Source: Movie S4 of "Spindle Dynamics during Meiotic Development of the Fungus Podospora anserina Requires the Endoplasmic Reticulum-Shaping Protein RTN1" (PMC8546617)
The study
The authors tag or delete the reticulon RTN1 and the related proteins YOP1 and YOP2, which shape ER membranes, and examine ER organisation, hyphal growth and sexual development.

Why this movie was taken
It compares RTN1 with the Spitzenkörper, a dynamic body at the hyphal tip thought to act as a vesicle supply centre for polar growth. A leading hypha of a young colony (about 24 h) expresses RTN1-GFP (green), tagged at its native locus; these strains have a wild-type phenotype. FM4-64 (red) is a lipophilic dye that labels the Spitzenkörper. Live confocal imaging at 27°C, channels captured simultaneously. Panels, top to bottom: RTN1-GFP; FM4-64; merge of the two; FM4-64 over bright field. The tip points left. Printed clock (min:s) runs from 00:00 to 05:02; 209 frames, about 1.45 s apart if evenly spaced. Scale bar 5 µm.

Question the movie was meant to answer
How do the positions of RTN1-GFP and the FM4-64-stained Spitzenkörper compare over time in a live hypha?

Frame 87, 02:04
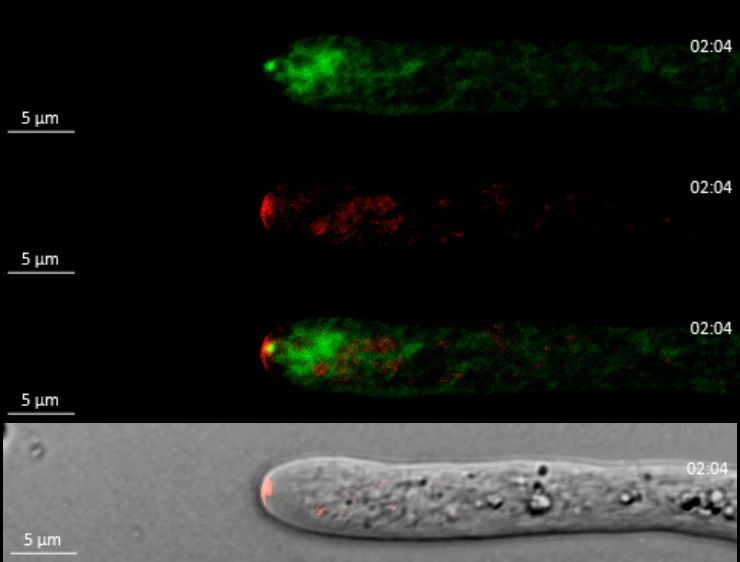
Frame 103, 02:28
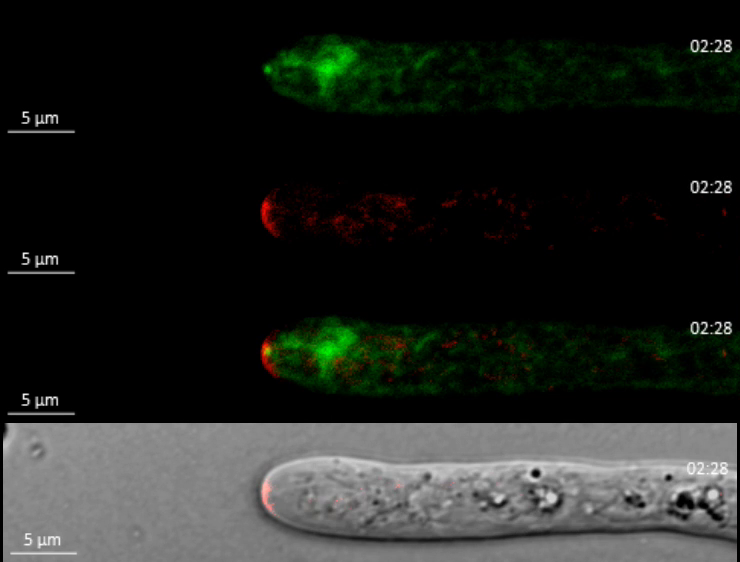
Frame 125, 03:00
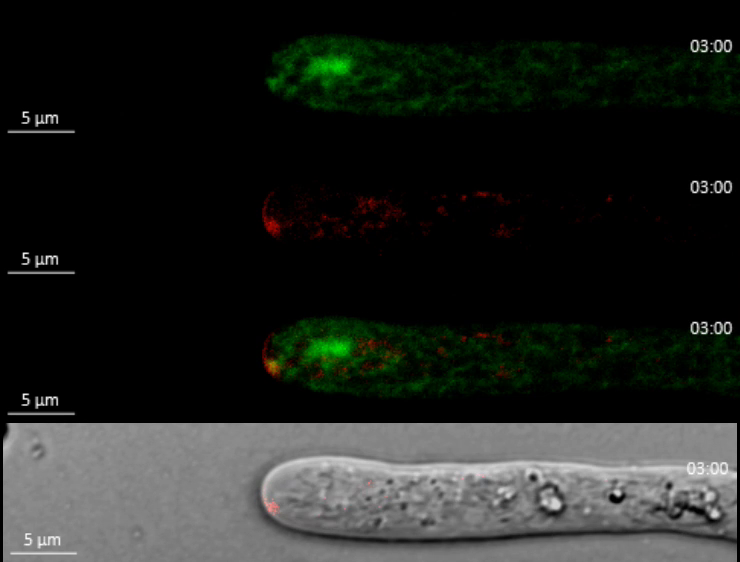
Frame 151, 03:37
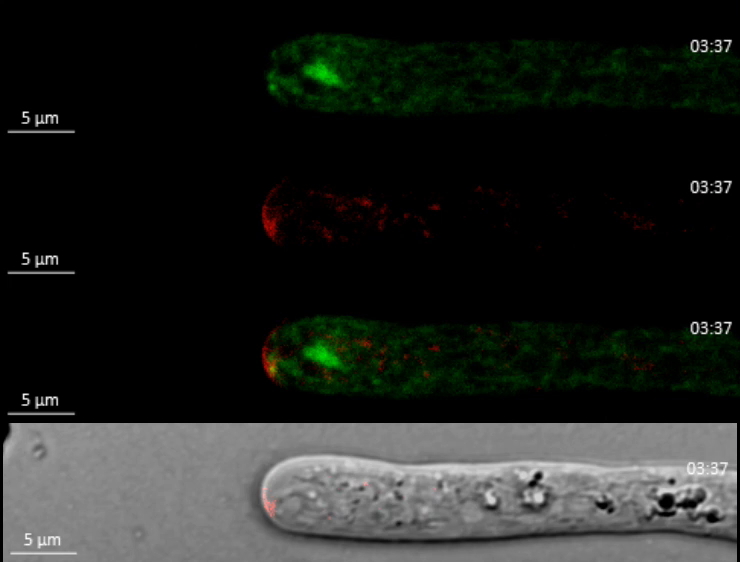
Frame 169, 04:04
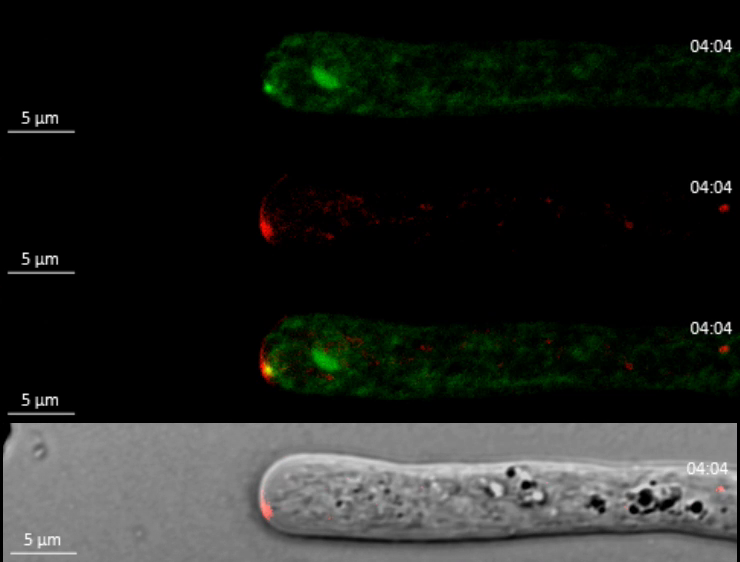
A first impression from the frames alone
RTN1-rich ER condenses into one compact mass during the stall and loosens when focused growth returns, roughly opposite to the apical RTN1 spot. Seen: RTN1 patches on the two flanks give way to one broad mass at about 01:51–02:09, just as the FM4-64 cap thins. The mass becomes a compact body while the apical RTN1 spot dims and breaks up (02:28–03:37). It then stretches to a strand and fades after about 04:09 as the apical spot sharpens. FM4-64 endomembranes lie mostly beside and behind it, so dye bleed-through does not explain it. Inference: the growth state may switch RTN1 or curved ER between a dispersed network and a condensed body. The mass might be ER gathered by a subapical actin array, a sheet or tubule stack, or ER around an organelle. The two RTN1 pools may exchange material, but no visible transfer links them. Compact patches in the growing hypha of Movie S3 show that clustering alone is not specific to stalls; the progressive concentration is the unusual part.

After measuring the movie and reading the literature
Tip ER gathers, then fades, during growth pause
In the one filmed fungal tip that paused, scattered patches of a membrane-shaping ER protein drifted backwards and became one clump that later shrank and faded; whether the pause caused this is untested, and merging of such patches was already known.

Three tests that a causal claim needs cannot be run here: more pausing hyphae, z-stacks, and photoconversion of the apical spot. A fourth, run now, went against an RTN1-specific supply from spot to mass: FM4-64-stained membranes drift rearward at nearly the same speed.

What is seen, in one hypha of one, is this. While the tip grows, RTN1-rich ER forms several patches behind the bright Spitzenkörper spot. After the tip stops at about frames 50-60 the patches drift together, and from about frame 73 they form one body about 5 µm back that stays single for about 200 s. In the other three RTN1 hyphae (S3 and two in S5) a single body lasts at most 48 s in measurable frames, but none of them stalls with spot loss, so they show only that a lasting body is unusual, not that stalls produce it.

The first description needs correcting. The body is only slightly brighter than the patches that made it; its summed signal rises by about a quarter to frame 101, and afterwards it stands out mainly because the surrounding apical ER dims. It shrinks from about frame 101, well before the tip advances again at about frame 160. It ends by fading, and the patchy network is not rebuilt by 05:02. This speaks against a reversible switch between dispersed and condensed ER. Gathering also begins before the apical spot falls, so spot loss did not start it.

Between frames 45 and 110 the texture between spot and mass moves rearward at about 4.6-6 µm/min, above a shuffled-frame null, and the drift is lost as the spot collapses. Shared movement with FM4-64 suggests a general rearward endomembrane drift.

A focal change is possible, especially for the fading: debris contrast doubles after frame 133 and the head widens, although distal ER brightness and sharpness show no step. Bleed-through is excluded.

The source paper reports that growth pauses when the Spitzenkörper disappears, and that apical ER compartments fuse and divide. Figs. 1, 3, 4 and S3 show stills and static profiles only. The nearest paper, PMC12427119, reports an RTN1 flow from the Spitzenkörper into apical ER domains in wild type, and single large apical ER compartments in an ERMES mutant. What is left as new is the sequence within one hypha through a pause: about 0.6 likely as described, about 0.3 that the growth state drives it.

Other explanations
1. Ordinary fusion/fission coinciding with a pause (about 0.2). For: fusion/fission is in the source text and Movie S5 legend, brief single bodies occur in S5. Against: run of about 200 s versus at most 48 s, directional drift.
2. Focus or tip bulging (about 0.15; higher for the fading alone). For: debris contrast doubles after f133, head widens 69 to 83-86 px at x=300. Against: merging is seen in-plane before that, distal GFP level and sharpness show no step, spot returns sharp.
3. Bleaching or phototoxicity (about 0.05 alone). Cannot raise the core to f101; could add to later loss or cause the pause; distal signal flat.
4. Reversible dispersed/condensed switch driven by growth state, the first reader's inference (about 0.05). Against: shrinks before regrowth, network not restored.
5. FM4-64 bleed-through: rejected.
6. ER around a nucleus or other organelle: no solid object in bright field, no nuclear marker; unresolved. Actin array: no marker; untested.

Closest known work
Nearest: PMC12427119 (opened in passages; its movies not seen). Same species, RTN1-GFP. Same: fusion/fission of apical ER domains; in wild type an RTN1 flow from the Spitzenkörper converging on them; in mdm10-1 the apical ER is often one large subcompartment or a packed mass; in Δyop1 apical domains are lost while Spitzenkörper RTN1 rises. Differs: mutants and steady state. Left as new: the sequence of merging and fading within one wild-type-behaving hypha through a pause.
PMC8546617 (opened): fusion/fission, and spot loss with a pause, not joined.
PMC12704382 (opened in passages): Botrytis vesicle Spitzenkörper or crescent related to growth rate; no ER clustering in those passages.
PMC3691152 (not opened, seen in search): Aspergillus peripheral ER disorganized by ER stress.
Ustilago apical ER dispersed by brefeldin A: only as cited in PMC12427119.

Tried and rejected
RTN1-specific flow from spot to mass: not supported, FM4-64 drifts alike. The flow method recovered an imposed 0.5 px/frame shift, and follows the forward-moving S3 patches. The earlier S5 segment 1 single-body run (39 sampled frames) was dropped because many of its frames had failed tip detection; a check repeats it with validity checks and three cut-offs. Peak/base against speed (-0.60) and lagged correlations are too autocorrelated to use. Mask tip position is biased when the apex dims; bright-field edge used instead. Debris registration failed on the last frame. Bleed-through rejected. Searches 22, 23, 24, 34, 35, 38 found no report of this sequence, within titles and abstracts of open papers.

